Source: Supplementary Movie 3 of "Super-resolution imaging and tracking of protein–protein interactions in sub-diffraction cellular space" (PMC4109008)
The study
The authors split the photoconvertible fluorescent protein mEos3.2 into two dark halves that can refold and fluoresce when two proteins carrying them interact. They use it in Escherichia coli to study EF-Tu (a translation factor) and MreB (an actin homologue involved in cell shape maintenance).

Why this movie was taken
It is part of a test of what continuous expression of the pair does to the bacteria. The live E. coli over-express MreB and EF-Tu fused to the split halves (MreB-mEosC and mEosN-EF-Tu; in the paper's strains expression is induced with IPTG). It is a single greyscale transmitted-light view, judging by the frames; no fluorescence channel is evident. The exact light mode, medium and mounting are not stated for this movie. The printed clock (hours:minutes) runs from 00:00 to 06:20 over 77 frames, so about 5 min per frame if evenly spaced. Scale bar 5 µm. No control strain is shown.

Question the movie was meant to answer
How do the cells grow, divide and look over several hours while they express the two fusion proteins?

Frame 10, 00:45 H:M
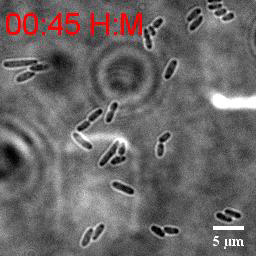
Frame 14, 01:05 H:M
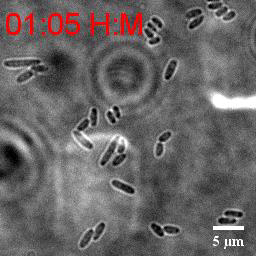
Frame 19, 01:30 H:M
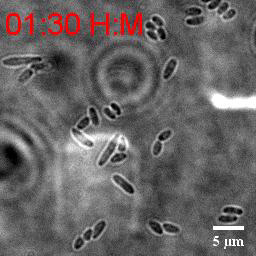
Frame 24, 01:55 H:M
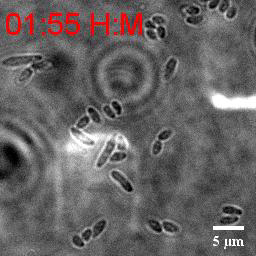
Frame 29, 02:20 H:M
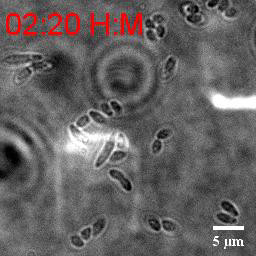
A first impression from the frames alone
Growth turns from length into width while division is still possible. Seen: slim rods (about 0.7 µm apparent width) become clearly broader (about 1.2-1.3 µm by 02:20) with little gain in length, while several cells still have sharp edges and projected area rises. Known: MreB guides side-wall insertion, and losing it widens E. coli. Inference: excess or poorly functional MreB fusion may weaken width control before growth stops. Starvation alone would more usually give short cells that are not wider. Without a control strain, the cause stays open.

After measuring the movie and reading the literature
Rod bacteria fatten into footballs while barely lengthening
In this film, all 12 measurable bacteria overproducing a tagged shape-controlling protein and its binding partner grew fatter over 35 minutes, 10 of them with little change in length, a football-like rounding that the paper itself already reports.

No control strain was filmed, so this movie cannot test why the cells change shape; it can only show that they do.

E. coli normally keeps a nearly constant width and grows by lengthening. Here, in cells over-expressing MreB-mEosC and mEosN-EF-Tu, that rule fails. Between 00:55 and 01:30, 12 of 12 measurable cells gained segmented width and 11 of 12 gained profile width; 10 of 12 kept length within 10%, and area rose in all 12. By 01:55 both widths were up in 12 of 12, with length steady in 8. By 02:20, the reader's last frame, 9 of 9 were wider but only 4 of 9 had steady length, and focus had worsened in all nine.

The reader's wording needs narrowing. Widening is already under way from frame 1, alongside elongation, in 4 of 4 cells. What changes later is that elongation slows, in 5 of 5 cells; width rate rose in 4 of 5 by one measure but only 2 of 5 by the other. The isolated rod, named as a best example, lengthened 21%. I saw one completed division clearly in the window, the bottom-left lower cell, and a later constriction in the isolated rod.

Could focus loss fake this? Seven of 12 cells softened by 01:30, so it matters. But all 5 cells that kept their sharpness widened, 3 of them with steady length. Blurring frame 12 widened none of 12 profiles, and simulated 1 µm defocus added at most 5% to profile width. The same defocus on frame 1 added up to 22%, so early changes are less secure, and the simulation is approximate.

For cause, the paper's stills and text are the only evidence. Separately over-expressed MreB and mEosN-EFTu looked normal; the split-fluorophore pair and a tethered pair made balls; MreB or MreB-mEosC alone reportedly made longer cells. This favours the MreB-EF-Tu pairing over simple excess or faulty MreB. But fixed cells expressing the pair were mostly normal rods (15, against 5 oval and 3 elongated), so pairing does not always round cells. Fewer MreB polymers is the authors' model, not shown here. Stress from light or mounting is not excluded, and the other movies opened cannot help.

The phenotype is not new: the paper cites this movie for rods becoming football-like. The nearest other paper I opened shows A22 widening E. coli while length falls (PMC12528386). What is left is per-cell numbers and a timing refinement.

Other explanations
(a) Excess or poorly functional MreB-mEosC alone: about 12%. For: it is over-expressed; Supp. Fig. 18a used untagged MreB, so it does not test the tag. Against: the text says MreB-mEosC alone lengthened cells, but I found no image or count; the blot shows MreB-mEosC alongside abundant endogenous MreB (Supp. Fig. 4; possibly different induction).
(b) Mounting, light or nutrient stress: about 13%. For: no uninduced cells filmed; elongation slowed in 5/5 cells; Movie 3 conditions not stated. Against: area rose in 12/12 cells over frames 12->19; separately expressed cells looked normal in a still, not a matched time-lapse.
(c) Defocus or optical swelling as sole cause: about 5%. For: 7/12 cells softened by frame 19 and 9/9 by frame 29; on frame 1 simulated defocus gave up to 22% FW. Against: 5/5 steady-sharpness cells widened, and simulated defocus of frame 12 raised FW by at most 5%.

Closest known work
PMC4109008 (source; opened): same movie, phenotype and MreB explanation. Left over: per-cell width/length numbers and the earlier start of widening.
PMC12528386 (nearest other paper, opened as passages): E. coli under the MreB inhibitor A22; width rises after about 15 min while length falls immediately; time-lapse on agarose pads. Same: progressive widening without elongation when MreB is inhibited. Differs: drug rather than an MreB/EF-Tu pair.
PMC5876373 (title and opening only): RodZ alters MreB and cell width in a concentration-dependent manner. Same: width depends on MreB state; differs in perturbation.
PMC8102728 (title and opening only): loss of MreB gives round cells and death.

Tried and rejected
Global threshold segmentation merged cells with background; replaced by seeded tracking plus cross-cell profiles (an earlier attempt, a check, returned no output). Halo ridge distance rejected as main measure: simulated defocus of frame 1 inflates it 0.33-0.37 µm. Excluded for ragged masks: arcLow at frame 12, TL_low from frame 22, botA at frame 29. My first pooled figures used 11 cells without TL_low; it is now included at frames 12->19 (W x1.16, sharpness x0.63). The first focus control used two cells; it was repeated on 12. The Fresnel simulation uses intensity only, no phase, so it cannot fully exclude defocus.

